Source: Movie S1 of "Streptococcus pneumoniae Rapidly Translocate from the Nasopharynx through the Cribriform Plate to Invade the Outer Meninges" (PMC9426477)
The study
The authors give mice pneumococci or inert microspheres through the nose, look for them in the tissues around the brain, and examine how immune cells in the meninges under the top of the skull behave with and without infection.

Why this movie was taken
It is the uninfected control for films of infected mice. A living, anaesthetised LysM-eGFP mouse is imaged by two-photon microscopy through thinned skull. Green is eGFP made under the LysM promoter, which marks myelomonocytic cells; neutrophils are the brightest. In the matching figure, blue is second harmonic signal from skull bone and collagen (furamidine-stained nuclei can also appear blue), and orange-yellow is rhodamine in blood vessels; the movie caption does not restate the colours. Single panel. The matching figure is a z-projection about 30 µm deep. The printed clock runs from about 6 min 39 s to 28 min 51 s over 21 frames, roughly 1.1 min apart. Scale bar 100 µm.

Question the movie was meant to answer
In a mouse without infection, how many LysM-eGFP cells are seen in the meninges, where are they, and do they move?

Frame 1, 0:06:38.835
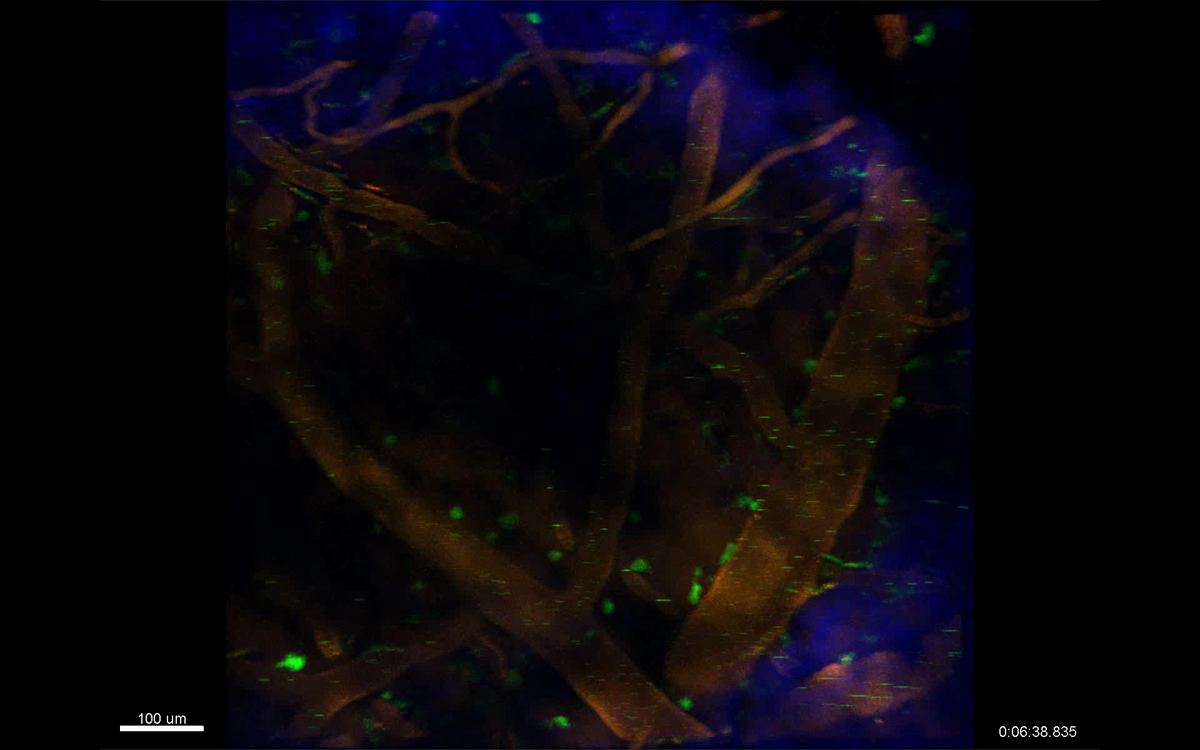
The meninges under the thinned skull are membranes threaded by blood vessels and patrolled by resident and visiting myeloid cells. Here rhodamine, by the matching figure's colour key, fills broad trunks up to roughly 90 µm wide, probably veins, and thinner branches. Second harmonic signal at the margins marks bone and collagen. LysM-driven eGFP reports myelomonocytic cells: neutrophils most strongly, with monocytes and some macrophages dimmer, so brightness alone cannot settle identity, especially as depth also dims cells.

In healthy mice, neutrophils mostly circulate, and few enter tissue without inflammatory signals. This uninfected animal sets that baseline: how many cells are present, where, and whether they crawl.

At this moment the tissue holds a few dozen scattered eGFP cells, with no dense cluster. Many are compact, rounded bodies about 10–20 µm across, lying between vessels or along their edges; a few beside the wide trunk are elongated. In this projection, cells at a wall could be inside or outside it. Blood is probably flowing: the short dashes concentrated over the large vessels fit circulating eGFP leukocytes swept past within a scan line or so. The compact cells must be moving much more slowly, but only later frames can show whether they stay or migrate.

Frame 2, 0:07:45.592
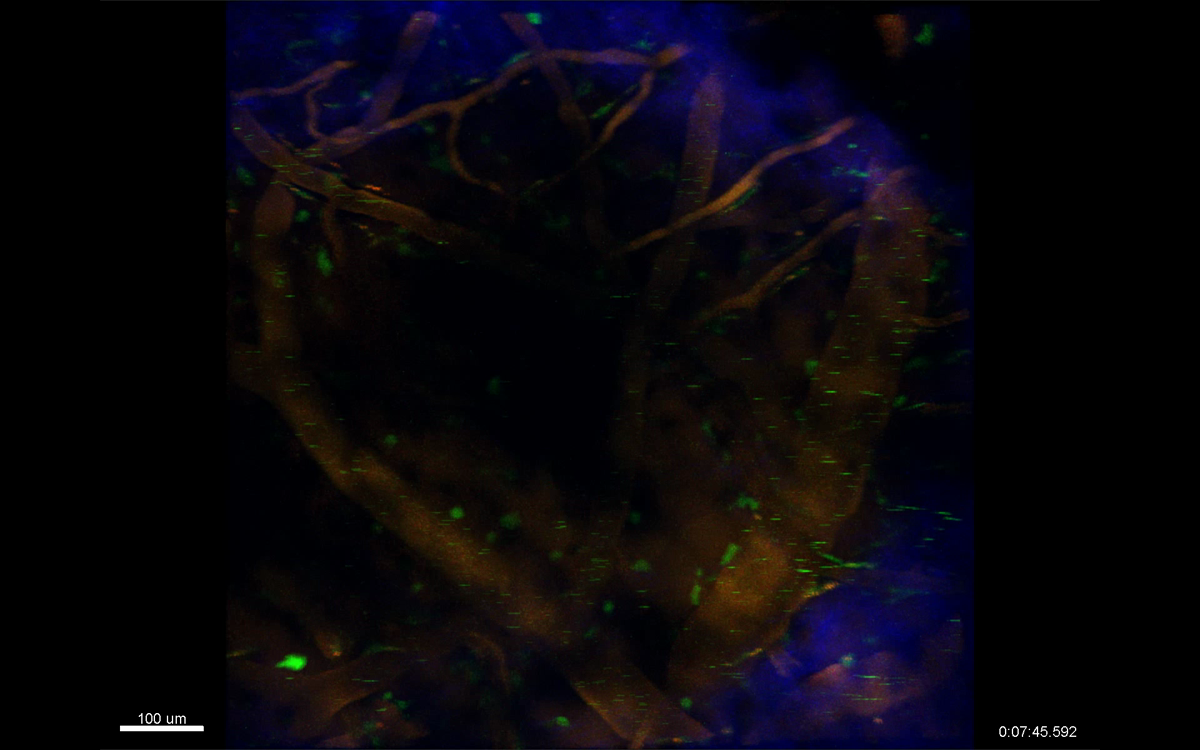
Most eGFP cells in the resting meninges hold their positions over this 67-second interval. The rounded bodies between vessels and the elongated pair beside the wide trunk stay within a few micrometres of where they were. Neutrophils crawling through inflamed tissue often cover about 10 µm a minute, so a comparable shift should be noticeable here. That stillness fits resident macrophages or other quiescent myeloid cells receiving little chemoattractant, although one interval cannot exclude slow or intermittent movement. The elongated pair could be perivascular macrophages, or leukocytes firmly held at the wall; they are not rolling with the flow.

The dashes over the large vessels have a new pattern, supporting a separate, fast-moving pool of eGFP leukocytes carried in blood.

The middle vessel and the trunks' lower ends lose rhodamine signal and sharp edges, and some nearby cells dim in place. A small focus shift probably explains this better than vessel closure or leakage.

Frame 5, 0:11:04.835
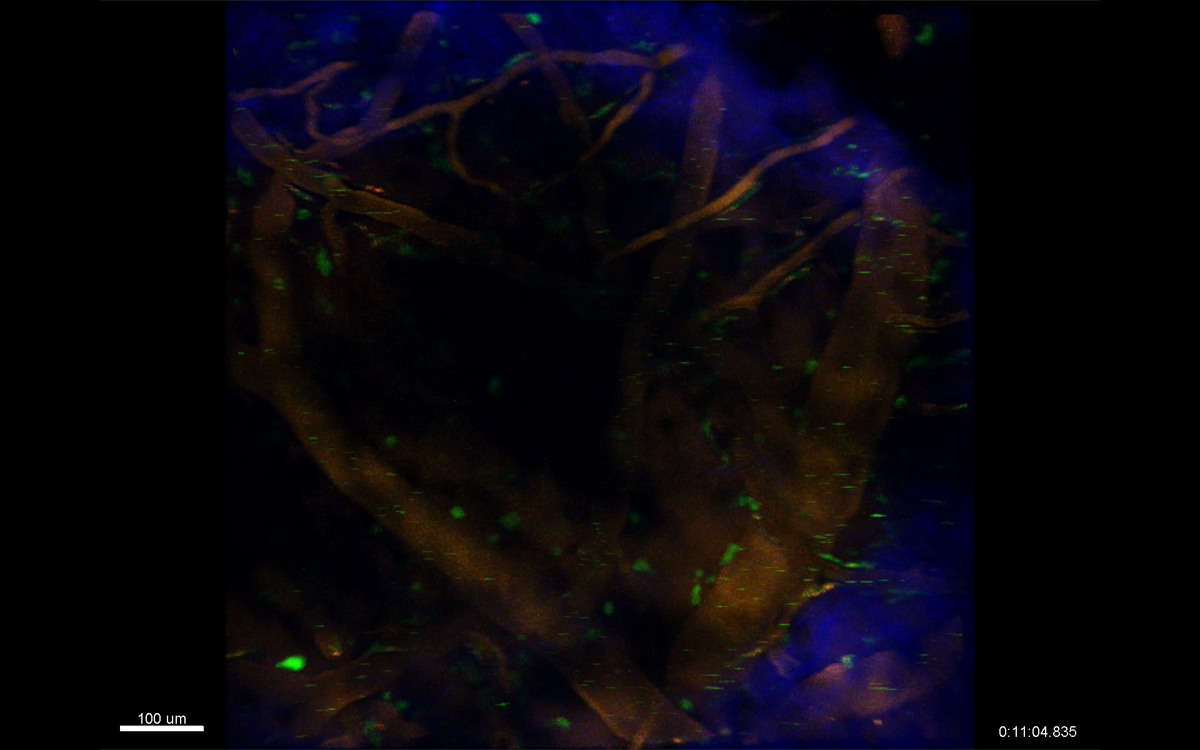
The resting meninges still hold a settled eGFP population, but a few brighter cells now come and go. Over 3.3 minutes the rounded bodies between vessels and the elongated pair beside the wide trunk move less than a body width, whereas steady crawling at 10 µm a minute would have carried them about 33 µm. This strengthens the case for resident or quiescent cells.

The short-lived cells behave differently. One bright, compact cell appears beside the wide trunk at about 9:58 and is gone a minute later. A faint side branch leaving the same trunk carries elongated eGFP signal in every frame: near its trunk end at 7:45, bright and about 20 µm farther along at 8:52, another 45 µm or so along at 9:58, and still near its far end at 11:05. This could be one cell moving away from the trunk in steps or several passing in turn. These are probably neutrophils or monocytes briefly slowed in small vessels, though the compact cell's vessel is not clearly visible. They add no lasting accumulation.

The middle vessel's lower part stays about as dim as it became at 7:45, while shallow vessels stay sharp. A lasting small focus shift therefore still fits better than a change in the vessel.

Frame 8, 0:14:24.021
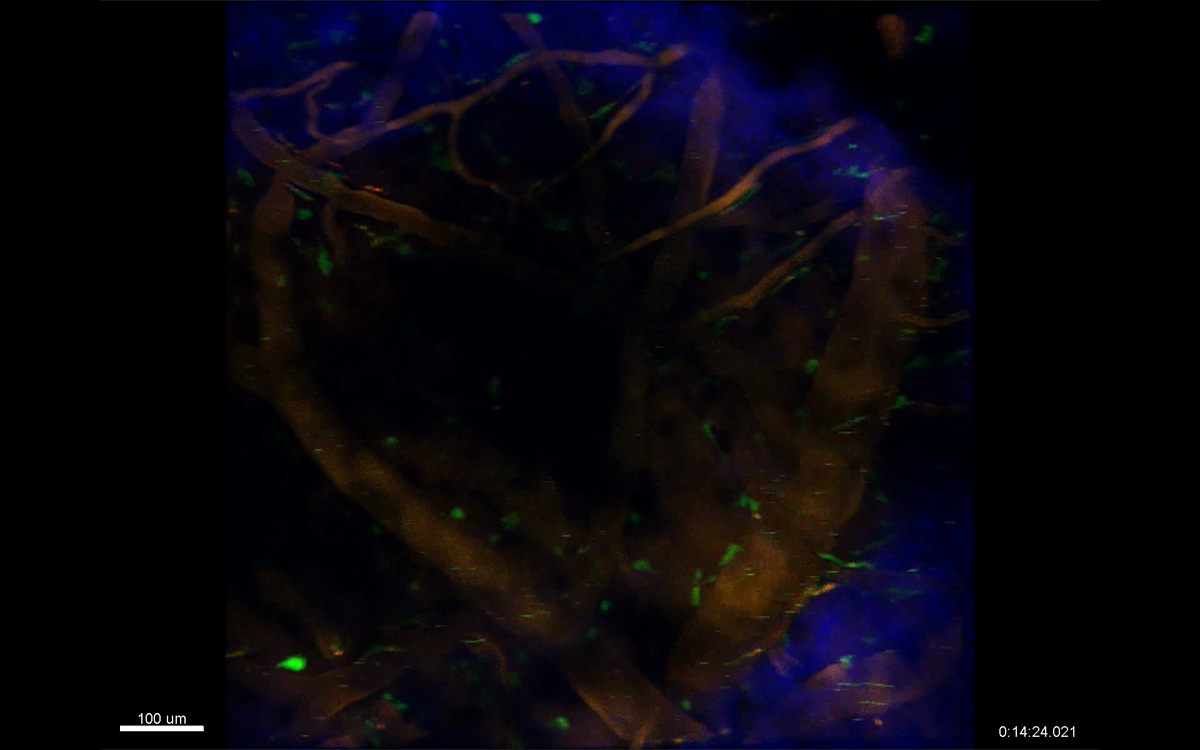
The resting meninges keep the same two-part pattern: a settled eGFP population, plus leukocytes that pause briefly at large and small vessels. Over another 3.3 minutes the rounded cells, the elongated pair and the slender cells hugging thin vessels stay put, as expected of perivascular or resident macrophages. The brightest cell, beside a vessel near the lower bone-free margin, does not move either. Its strong eGFP suggests a neutrophil, so even a likely neutrophil can sit still here.

At 12:11 a compact bright cell appears over the upper wide trunk and an elongated one lies along a short branch leaving that trunk. At 13:17 a compact cell sits at the trunk's lower edge and a streak lies along a thin branch feeding it. None remains in the next frame. At 14:24 a slanted row of short dashes crosses the lower trunk, possibly one cell displaced between scan lines or depths. Such cells are probably rolling or briefly tethered, but frames a minute apart cannot link them.

Dashes fall to less than half their number in the first five frames, while settled cells keep nearly all their eGFP signal. Fewer circulating eGFP leukocytes or altered flow could explain this, but fine grain is also being lost from the recording, so faint dashes may simply be missing.

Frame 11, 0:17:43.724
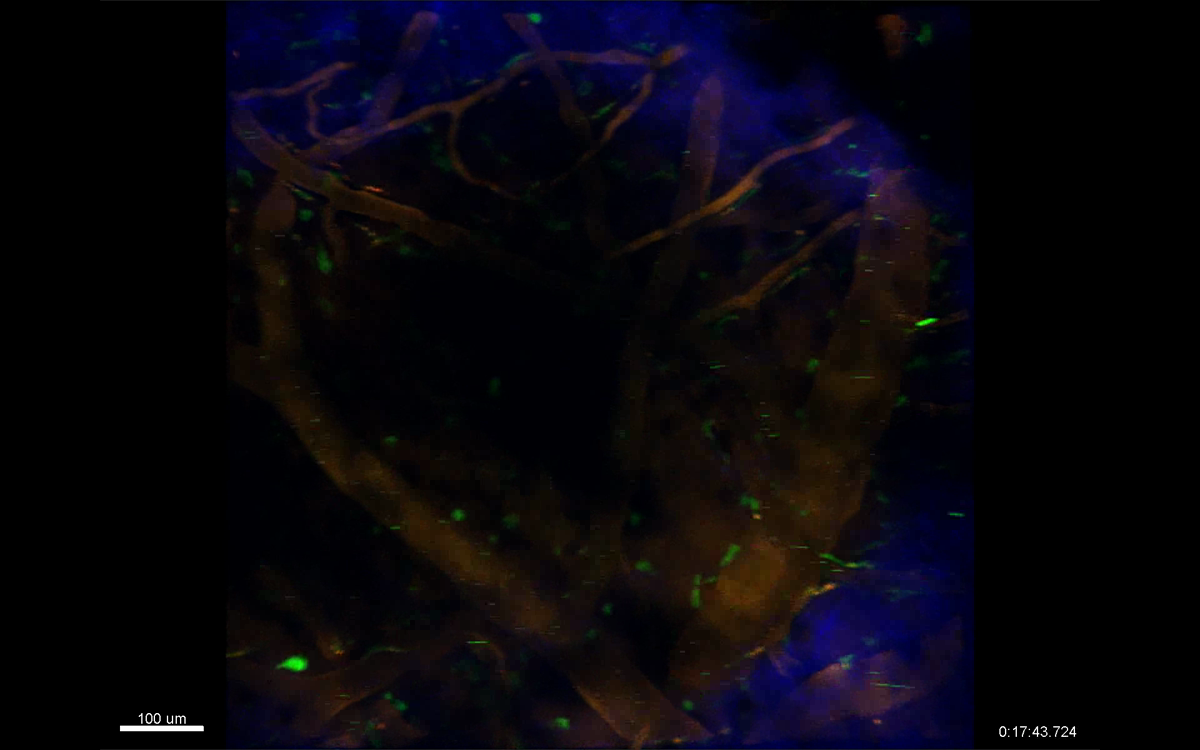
The resting meninges still let circulating leukocytes pass without keeping them, and the clearest example now lies inside a small vessel. A bright eGFP cell about 25 µm long lines up with a thin rhodamine-filled branch beside the wide trunk. It is probably a neutrophil squeezed lengthwise by a narrow lumen, although movement during scanning could exaggerate its length.

No such cell is obvious at 15:30. Three appear at 16:37: one at the trunk's upper end, one between vessels and one along a faint side branch. All three are gone from those places by 17:43, when the new cell appears in a different branch. This supports brief slowing in small vessels as well as at large ones, probably from physical constriction or weak tethering. One-minute sampling cannot show whether any two sightings are the same cell.

The settled population, including the brightest cell and the elongated pair, again stays put, so this traffic has produced no visible recruitment.

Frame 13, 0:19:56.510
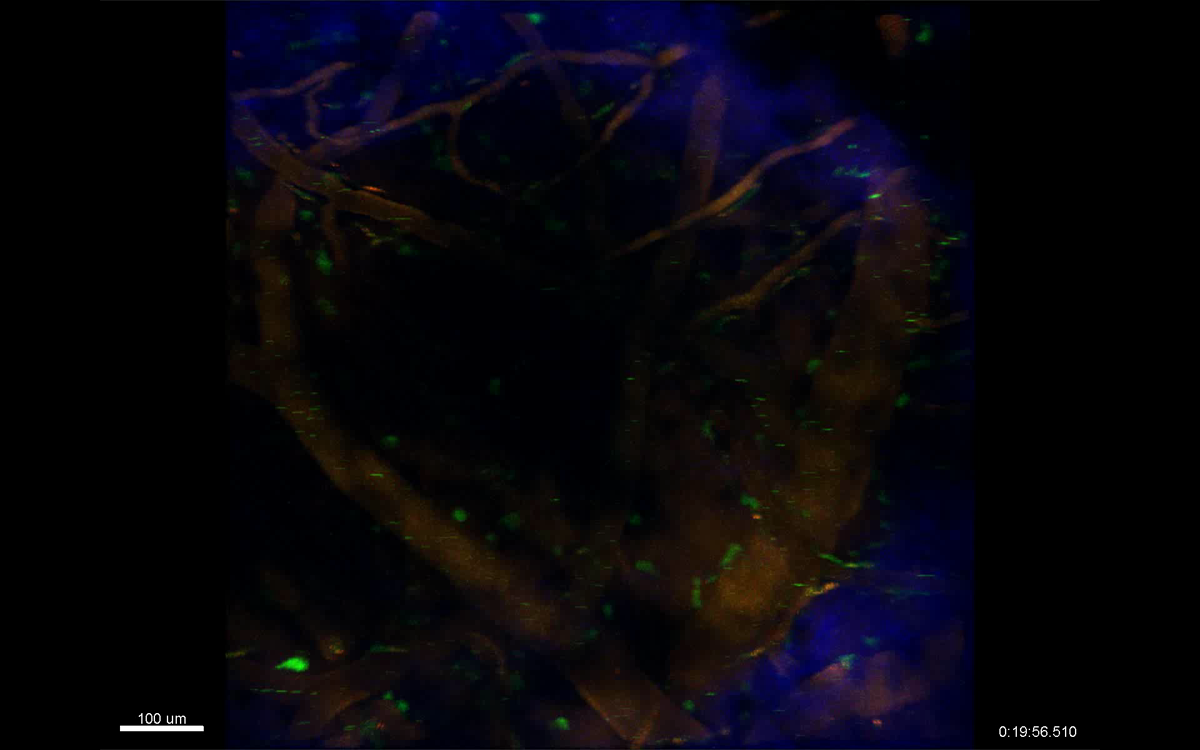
The resting meninges keep turning over leukocytes inside the vessels while the settled cells stay nearly where they are. The stretched cell in the small side branch is gone by 18:50. At that time a compact eGFP cell, about 20 µm across, sits over the middle vessel where a thin branch crosses it, and a slimmer one lies along another thin branch. Both are gone by 19:56. The compact cell's intact outline means it was nearly still while scanned, so it was probably a neutrophil or monocyte briefly tethered in the vessel.

Where the side branch meets the wide trunk, a stack of short dashes now appears, probably leukocytes passing through the junction; their direction cannot be read. Dashes over the upper wide trunk partly return, but over its lower part and the opposite trunk they remain clearly sparser than in the opening minutes. Settled cells have lost only about a tenth of their eGFP signal, whereas rhodamine has faded much more over the opposite trunk. Fewer circulating leukocytes, altered flow or faint dashes lost from the recording could each contribute, so this is not evidence of slowing.

The brightest cell, the elongated pair and most rounded cells have not migrated, and none of the passing cells has joined them.

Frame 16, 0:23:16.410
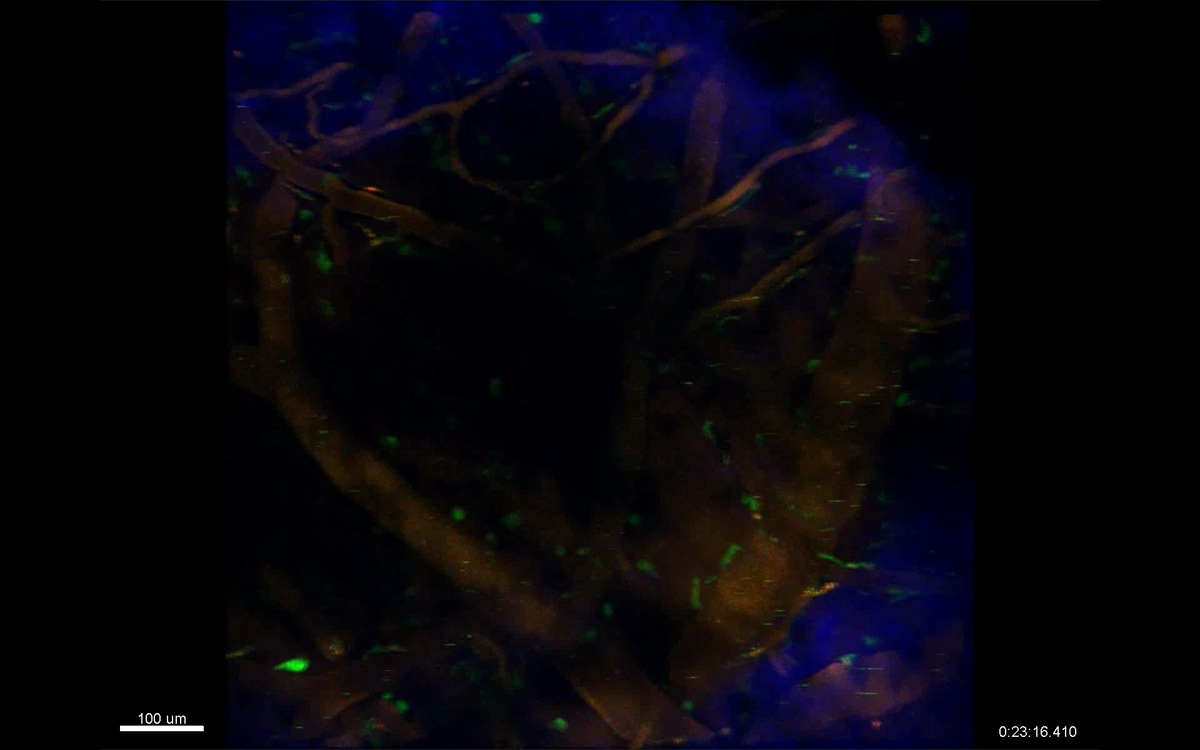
The resting meninges go through a quieter stretch: eGFP leukocytes keep passing in the blood, but no compact or stretched cell obviously pauses in a vessel in these three frames. The stack of dashes at the side-branch junction is gone by 21:03, as expected of cells in transit. A short row of dashes near the brightest cell at 21:03 is also brief. Dashes over the upper wide trunk thin out and stay few, with one in the thin branch feeding that trunk at 23:16. Pausing therefore looks sporadic, probably because healthy endothelium displays few adhesion molecules, though one-minute sampling misses short stops.

The brightest cell, the elongated pair and most rounded cells remain in place after nearly 17 minutes, when straight crawling at 10 µm a minute would cover about 165 µm. One dim cell over the upper part of the opposite trunk is an exception: it has crept about 10 µm toward that vessel's edge, while a neighbour barely moved. It could be adherent inside the vessel or lying on its wall.

Some settled cells also change shape steadily. The brightest cell has lengthened slightly and narrowed, while a cell beside the wide trunk, above the elongated pair, has shortened from about 30 to 22 µm. This fits macrophage-like or adherent cells remodelling without travelling, although a slow focus change could contribute.

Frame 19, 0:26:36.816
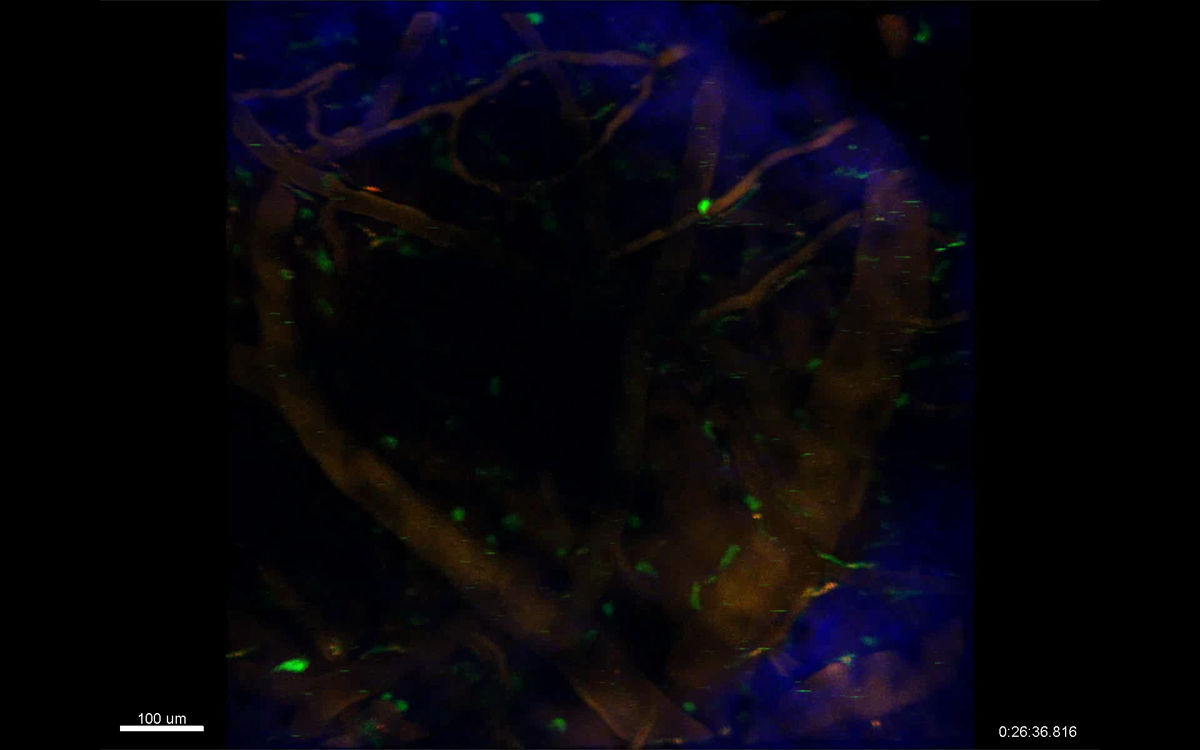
The resting meninges end their quiet stretch when another leukocyte pauses at a vessel. No comparable cell is obvious at 24:22 or 25:29, but by 26:36 a bright, compact eGFP cell about 15–20 µm across sits where the thin branch crosses the middle vessel. Its strong signal and intact outline fit a neutrophil that was nearly still while scanned. It lies about 11 µm from where a cell sat at 18:50. A bend, narrowing or patch of slightly stickier endothelium may slow cells there, but two sightings could be chance, and the projection cannot tell which vessel holds the cell.

Bright slanted dashes also appear along the short branch leaving the upper wide trunk, probably a moving leukocyte displaced between scan lines or depths. The same branch held an elongated cell at 12:11 and a row of dashes at 19:56, so it seems to be a regular route for eGFP leukocytes.

The brightest cell and the elongated pair have not migrated after 20 minutes, and nor have most rounded cells; the dim cell creeping over the opposite trunk has moved about 15 µm in all. One new arrival at the crossing does not amount to recruitment.

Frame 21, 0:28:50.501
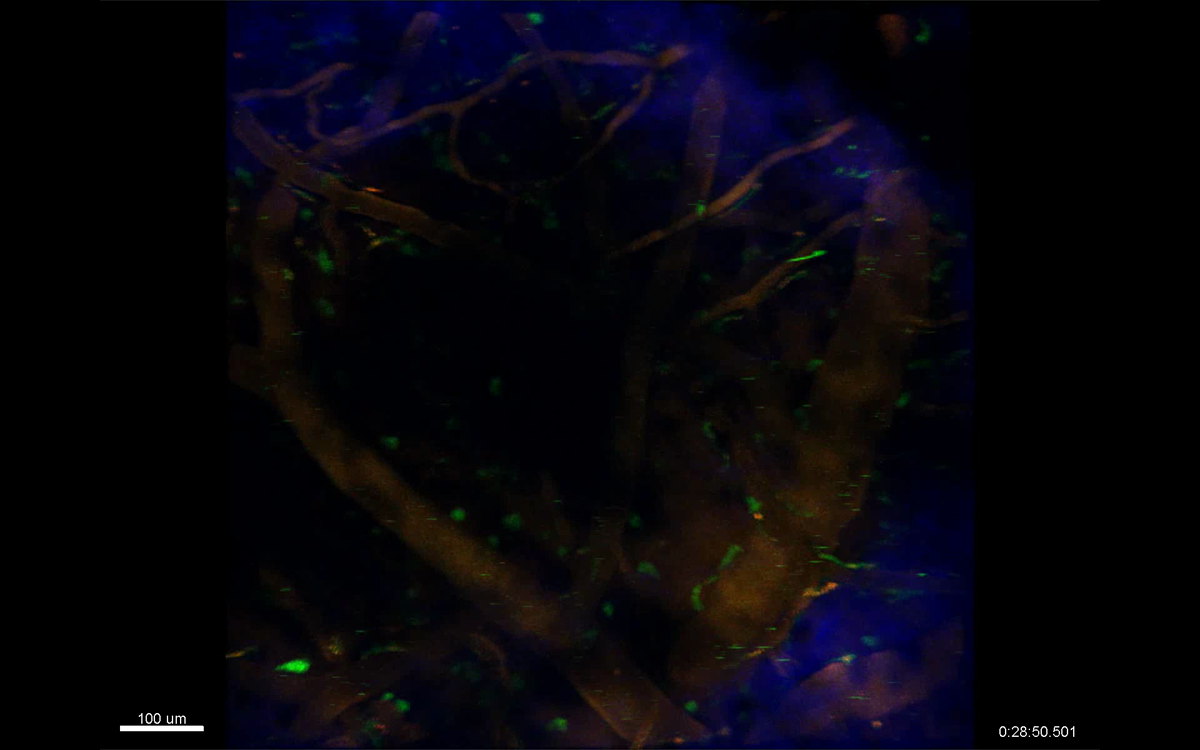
The resting meninges hold one leukocyte at a vessel longer than any earlier visitor clearly stayed, but still show no build-up. The bright eGFP cell at the crossing is there at 26:36 and again at 27:43, now drawn out on one side from about 20 to 27 µm, as expected of an adherent leukocyte deforming under flow or beginning to crawl. By 28:50 only a smaller, dimmer signal about 10 µm across remains. No settled cell was visible there before, so this is probably the same cell mostly out of the imaged depth or leaving during the scan. Pauses can therefore exceed a minute.

At 28:50 another bright cell lies along the thin branch feeding the wide trunk. Its length of 40 µm or more is long for a neutrophil, so it is probably squeezed by the lumen and also moving during the scan. It need not be the crossing cell, which was in a different place about 145 µm away.

Over 22 minutes, nearly all the settled cells have kept their places. The clearest exception crept about 16 µm along the opposite trunk, under 1 µm a minute; a few others changed shape, including the elongated pair, now joined by a thin strand of signal. The passing cells have formed no cluster. That is the uninfected baseline: sparse, mostly still myeloid cells, with fast motion largely confined to vessels.

